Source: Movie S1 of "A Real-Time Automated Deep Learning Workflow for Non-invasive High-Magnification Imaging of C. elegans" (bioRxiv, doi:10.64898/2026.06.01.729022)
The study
The authors build an automated microscope workflow to image individual adult C. elegans, unanaesthetised and unrestrained, in microfluidic chambers. A YOLO model looks for the worm's head in each camera frame, a motorised XY stage can move the field of view, and focus is adjusted from image sharpness.

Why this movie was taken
It is the example of the workflow running at 40×, in one adult in a chamber; the strain is not stated for this movie. Single panel, grey transmitted light (brightfield is used for tracking), no fluorescent marker. The chambers (3800 × 1700 µm) contain round micropillars 200 µm across; the field of view is about 400 × 400 µm, so a chamber is scanned as tiles. The stage can move, so the background may shift. Overlays: a green oriented box labelled "Head" with the detection confidence in percent, a status word such as "Tracking", and the playback speed ("5x slow-motion" or "1x speed"), which changes during the movie. The workflow runs at about 22 frames per second; no clock or scale bar is seen in the first and last frames.

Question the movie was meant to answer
How do the worm's head, the field of view and the focus behave over time while the automated workflow runs at 40×?

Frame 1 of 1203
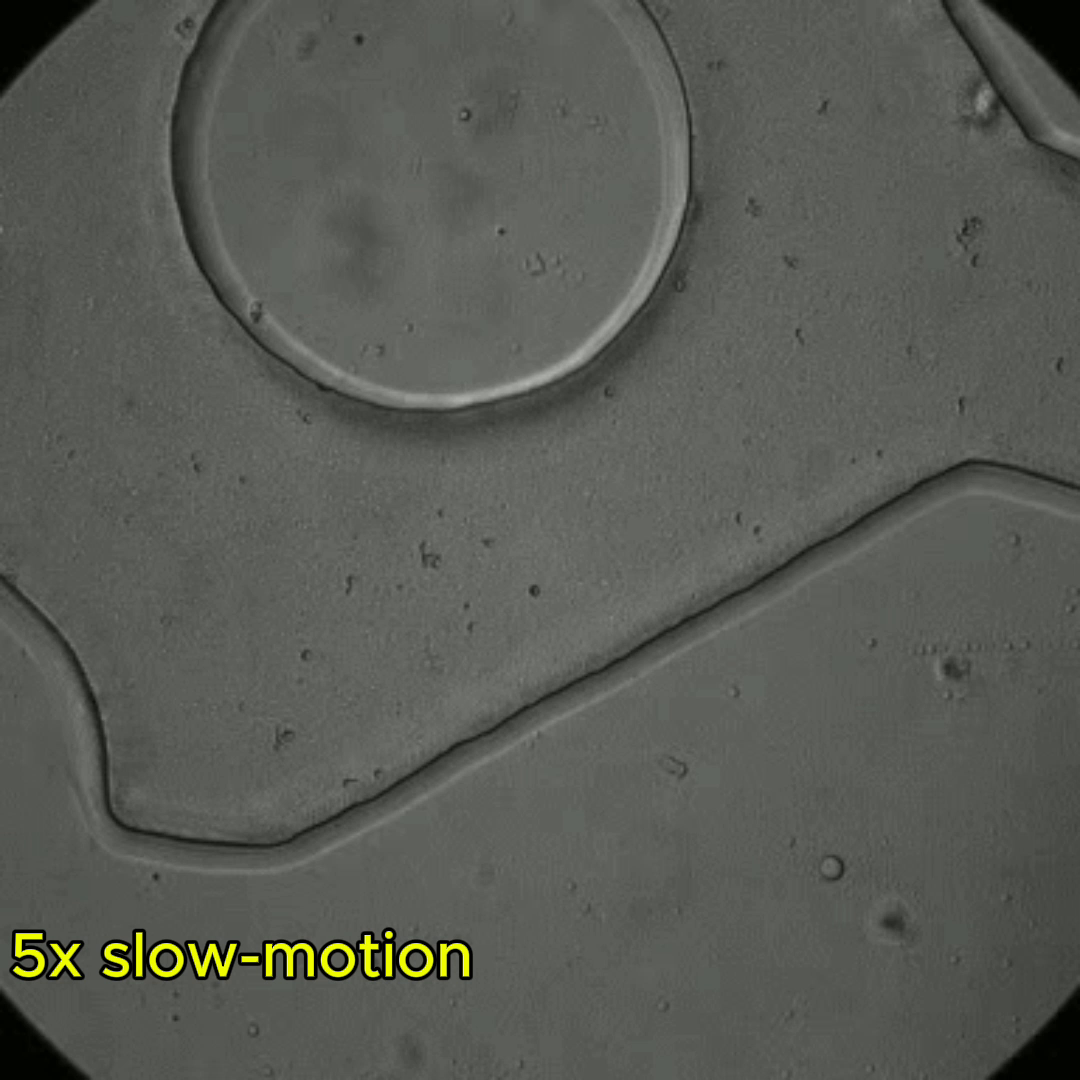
The animal under study is a single adult *C. elegans*, a roughly millimetre-long nematode living awake and unrestrained in a liquid-filled chamber. Its body-wall muscles contract alternately on the dorsal and ventral sides under motor neuron control, and the resulting bends travel along a body held stiff by internal pressure and cuticle. The head also makes its own faster side-to-side searching movements, carrying the sensory endings, the mouth and the pumping pharynx. In other work, worms in pillar arrays push off solid posts to gain thrust, so the pillars here probably shape the worm's path as well as confine it. The experiment asks whether a 40× view can find this head and keep it framed and sharp while the worm behaves freely.

At this moment the worm is elsewhere in the chamber: only a micropillar, the chamber's side wall and the fluid space between them are visible, with no body, head or detection box. Because the field covers only a small part of the chamber, an empty view says nothing about whether the worm is active or healthy. The system is probably still searching. The scattered small particles could be food bacteria or debris; transmitted light alone cannot separate them.

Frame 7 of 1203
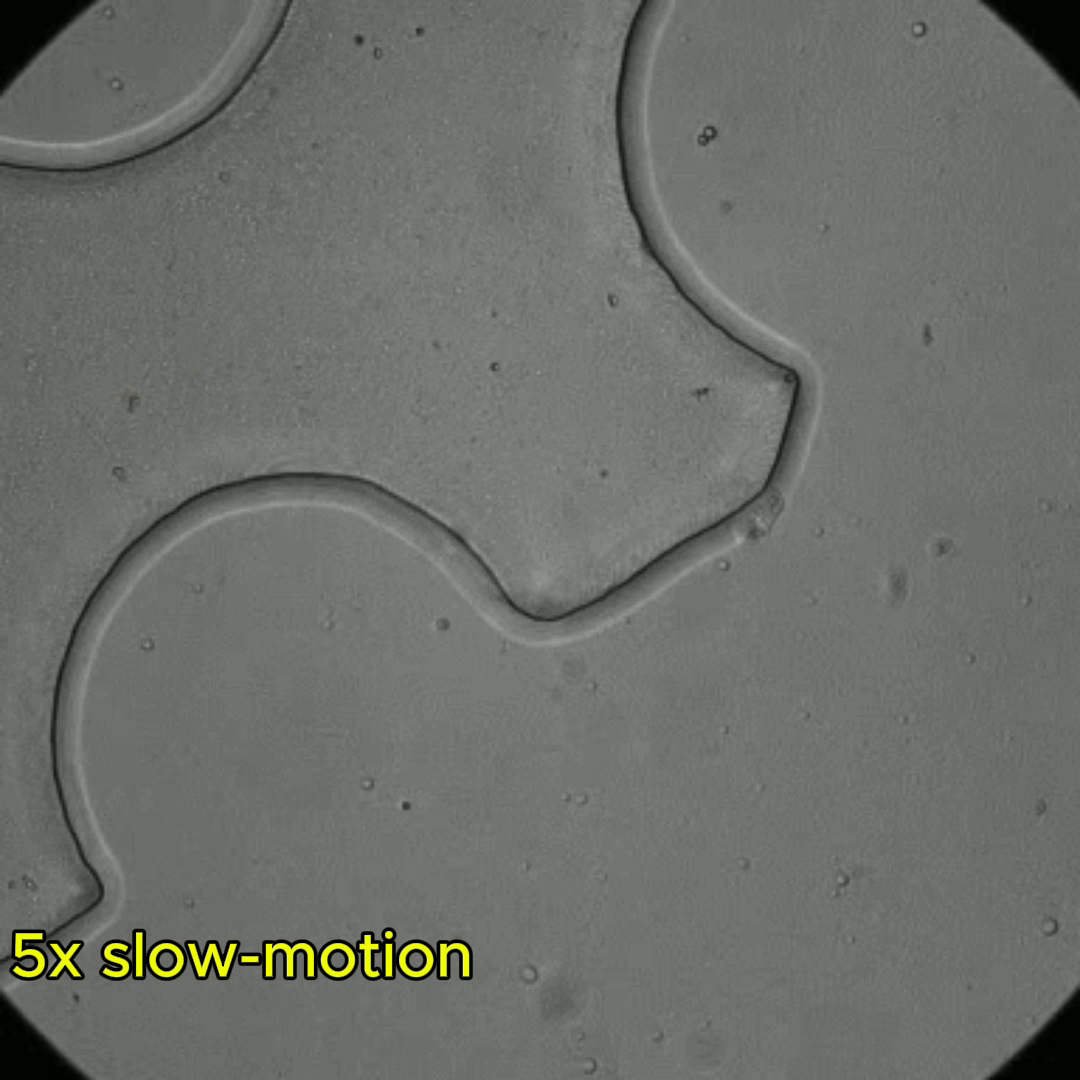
The worm is still elsewhere in the chamber, so this interval shows nothing of its behaviour. The stage has moved to another tile, where a scalloped stretch of wall closes off the fluid, probably near an end or corner, with part of a pillar opposite. This whole-scene change supports the earlier reading that the system is searching tile by tile.

An adult is roughly a millimetre long and several tens of micrometres thick, so a body lying in this fluid would be obvious. The visible part of the recess is therefore empty, and no head box has appeared. The rounded wall bulges are similar in curvature to the pillars and would probably give a passing worm further surfaces to push against, though no contact is seen here. The sharp wall edges show that focus suits the chamber structure, but not yet whether it suits the worm's head.

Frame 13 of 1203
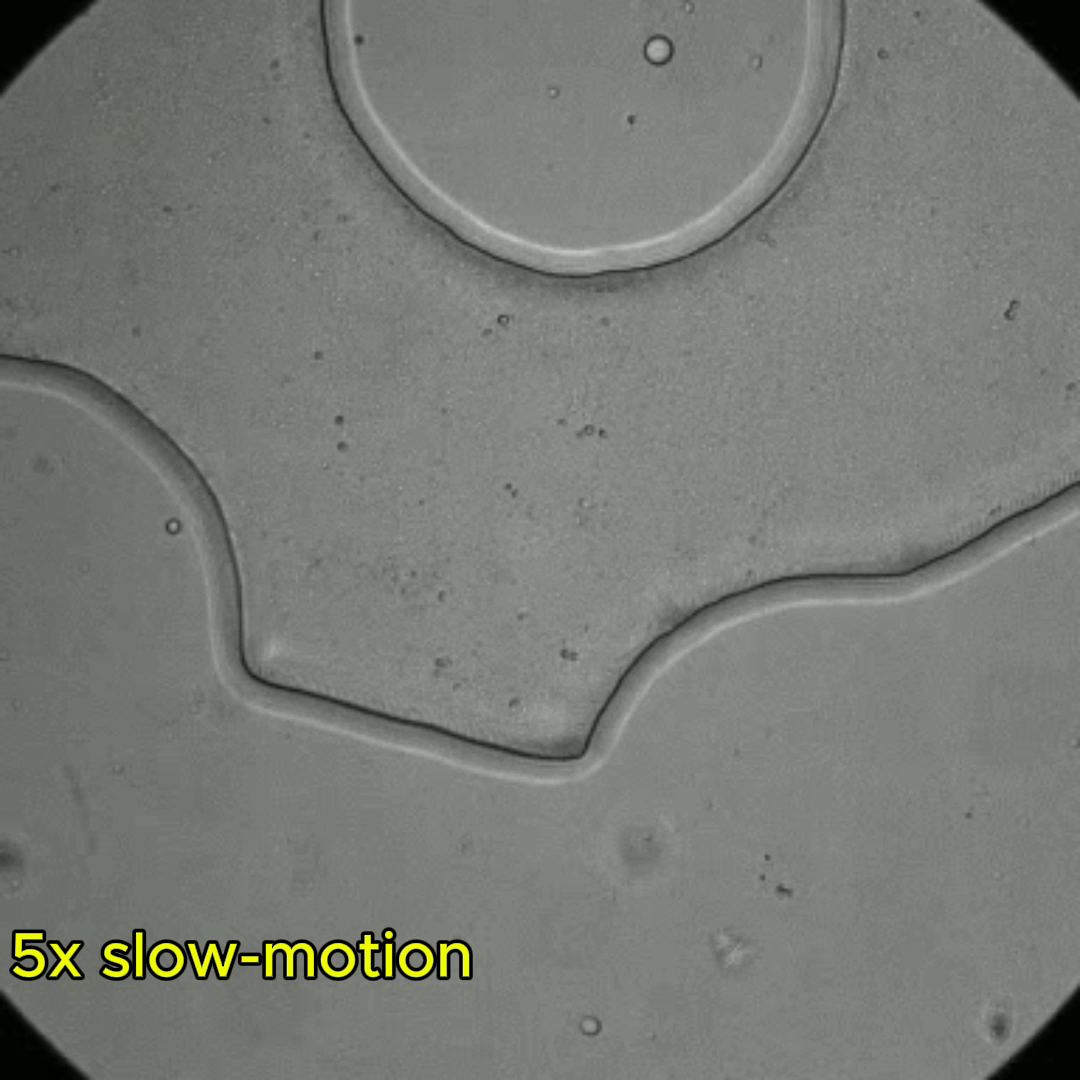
The worm is still out of view, so its behaviour remains unobserved. The stage has brought in a third tile, with most of a pillar facing another scalloped stretch of wall. No body crosses the fluid and no head box has appeared, which fits a search that has not yet met the animal.

This tile does show the space the worm has to move through. Taking the pillar as 200 µm across, the passages between it and the nearest wall bulges are roughly 120 µm wide. An adult, usually some 50-80 µm thick, should pass without being squeezed, but its bends would probably bring it against both surfaces.

The particles can now be read a little better. Fine grain is mostly confined to the fluid and is probably suspended food bacteria, whereas larger specks and round bodies also lie over the solid pillar and wall, so many of those belong to the device.

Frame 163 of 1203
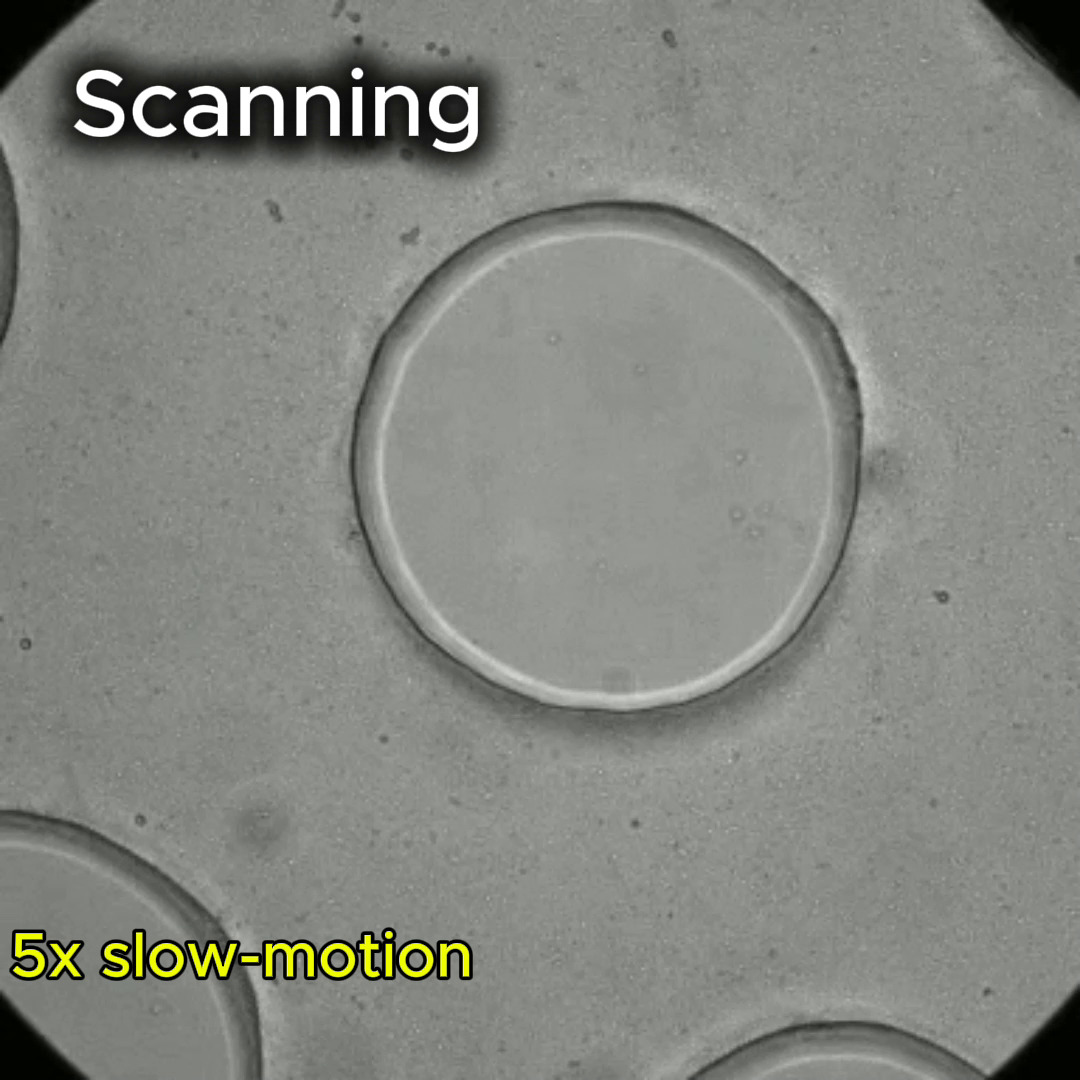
The worm has now been met in pieces, mid-body and then tail, but its head has not been found. Early in the interval a trunk some 75-80 µm thick curved through the gap between a pillar and the scalloped wall, packed with rounded bodies roughly 30 µm across. Their size and crowding suggest embryos in the uterus. The next tile showed the body narrowing to a thin, pointed tail beside a wall bulge. Embryos and a whip-like tail, rather than a male's fan, make this a gravid hermaphrodite. These still views cannot show whether it was crawling or resting.

No head box appeared in either tile, and the scan then moved on through tiles without a clear worm body, including the present pillar in open fluid. The "Scanning" label confirms the tile search, so the worm's disappearance reflects stage movement rather than escape.

The chamber also holds offspring. One pillar has a shelled egg about 60 by 30 µm lying near it, with a folded, late-looking embryo inside, and another has a cluster of oval eggs about 45-50 µm long. This animal probably laid them, though no laying is seen.

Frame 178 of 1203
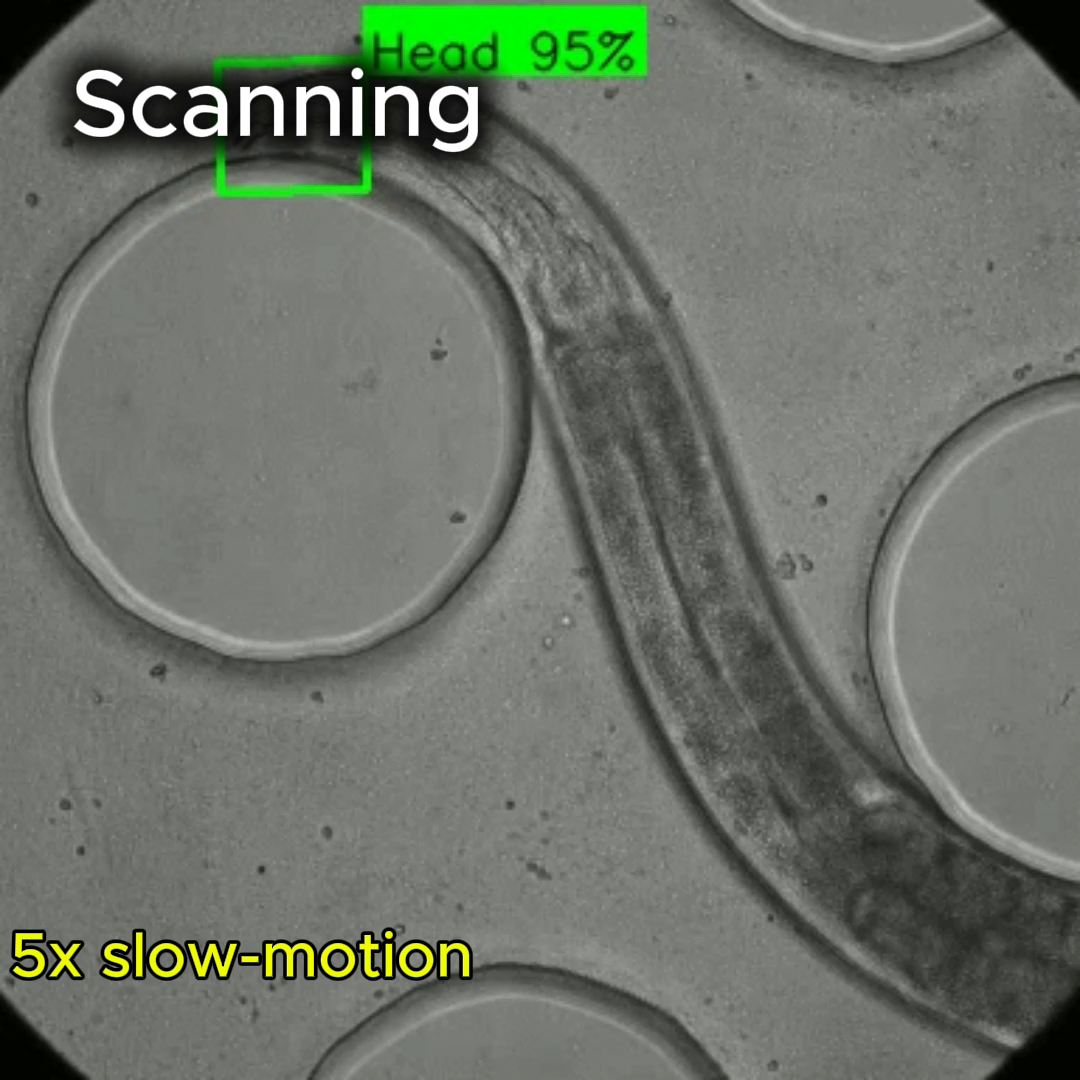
The worm's head has now been found, and its front half lies bent between two pillars in an S. The head end curls closely over one pillar, and farther back the trunk bends the opposite way beside the next. Opposing dorsal and ventral muscle contractions probably set these bends, with the posts as supports, but one view cannot show whether the worm is pushing forward or resting.

The detector marks the head at 95%, and the anatomy agrees: a paler, tapered stretch about 190 µm long, holding the mouth and an adult-sized pharynx, gives way abruptly to dark granular intestine. The dark grain is probably fat and gut granules, and the thin line along it probably the gut lumen. Farther back, rounded bodies pack the trunk, as in the mid-body tile met just before, strengthening the gravid reading.

The change of region reflects stage movement. The status still reads "Scanning", with the head near the field's edge, not yet centred.

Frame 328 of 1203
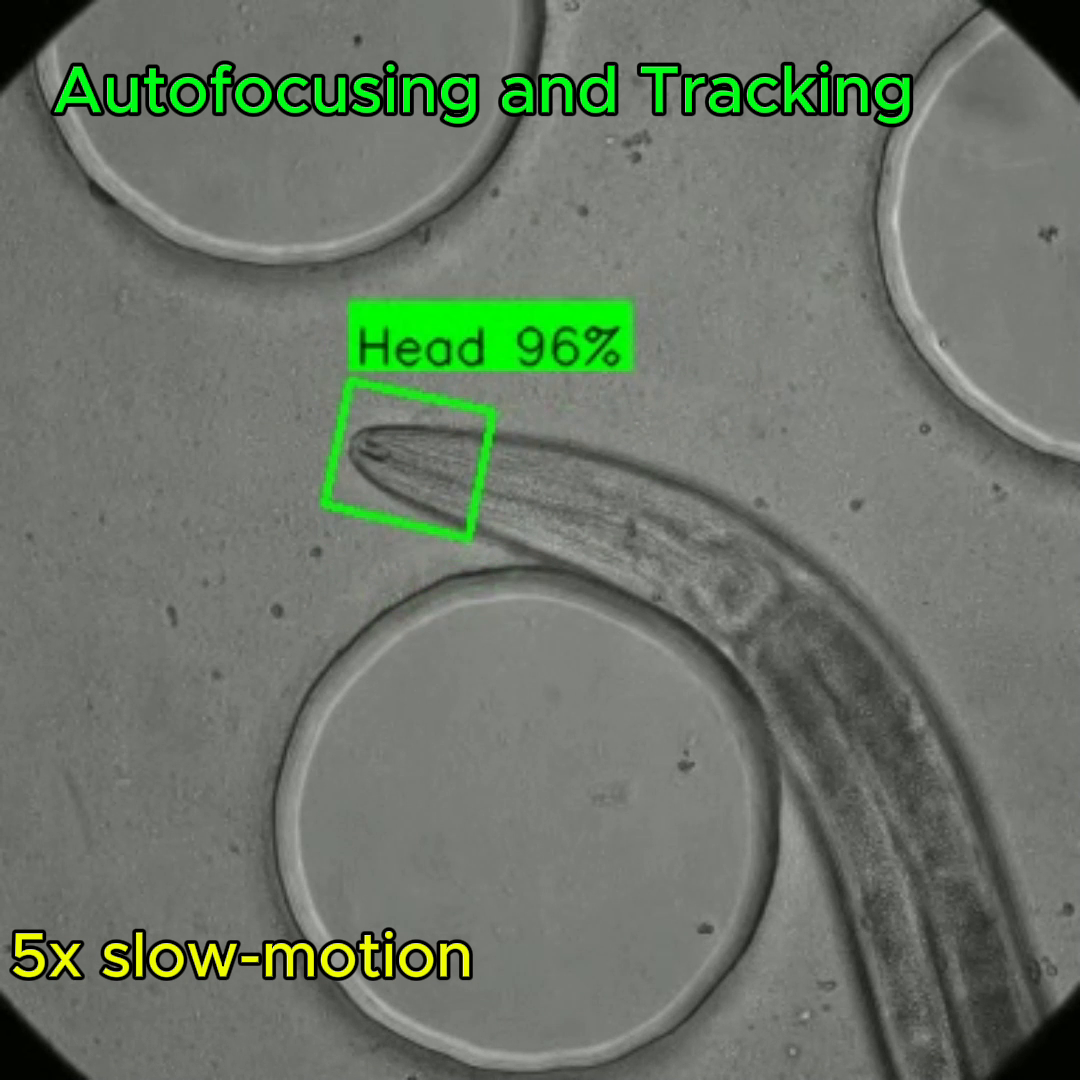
The worm is sweeping its head while the trunk behind stays lodged along the pillar. The stage centred the head early on, and the pillars have held still since, so the later swings are real. The head end curls over the pillar, lifts into open fluid, and repeats this before ending partway between, with the tip travelling about 110 µm. Neck and head muscles probably contract alternately on opposite sides while the post acts as a pivot. This looks like exploratory head movement, perhaps sampling chemical and touch cues. The trunk creeps forward only about 20-30 µm, so this is not sustained crawling.

As autofocus begins, the paired dark lines of the mouth lining sharpen, and a rounded bulb about 30 µm wide appears just before the intestine. It is probably the pharynx's terminal bulb, which houses the grinder, supporting the earlier pharynx reading. Pumping cannot be judged here. Detection holds at 94-97% across these postures.

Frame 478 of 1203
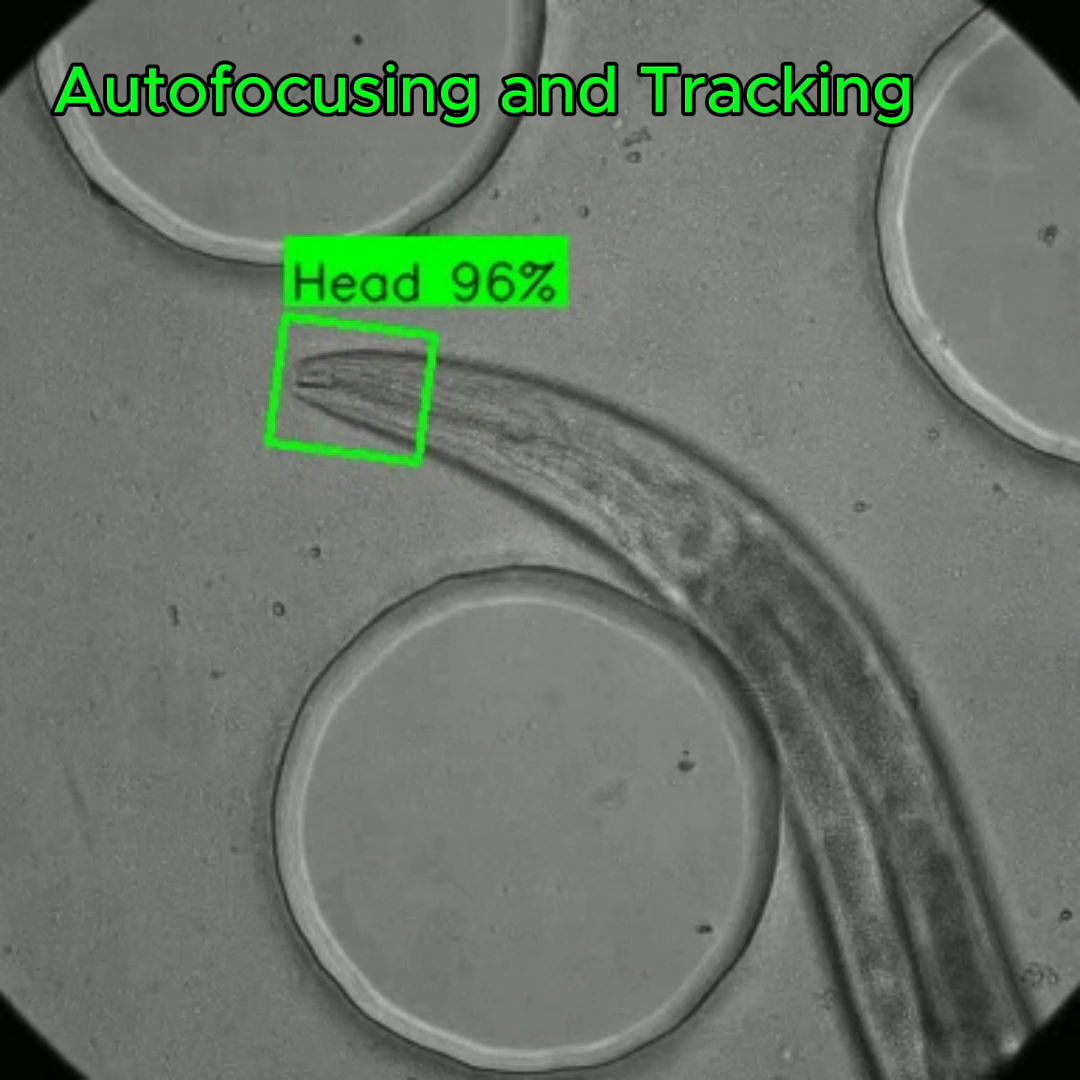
The worm is still searching with its head, but its body is now also sliding forward along the pillar. The head end lifts into open fluid, bends back toward the post and straightens again, its tip covering about 75 µm, less than before. Meanwhile the terminal bulb and the front of the intestine advance about 35 µm around the post, mostly in the later part of the interval, leaving the neck clearer of the pillar. The trunk keeps nearly the same curved track, which suggests sliding past the post rather than just rebending. Muscle waves farther back probably supply the thrust, but they are out of view.

The pharynx sharpens step by step, clearly showing its bulb, the junction with the intestine and long internal lines, probably including the lumen. It then softens, as the pillar rims return to the look they had when autofocus began. Rims cannot move with the worm, so the lens has probably been stepped through depth and brought back. Pumping remains unresolved, and detection stays at 95-97%.

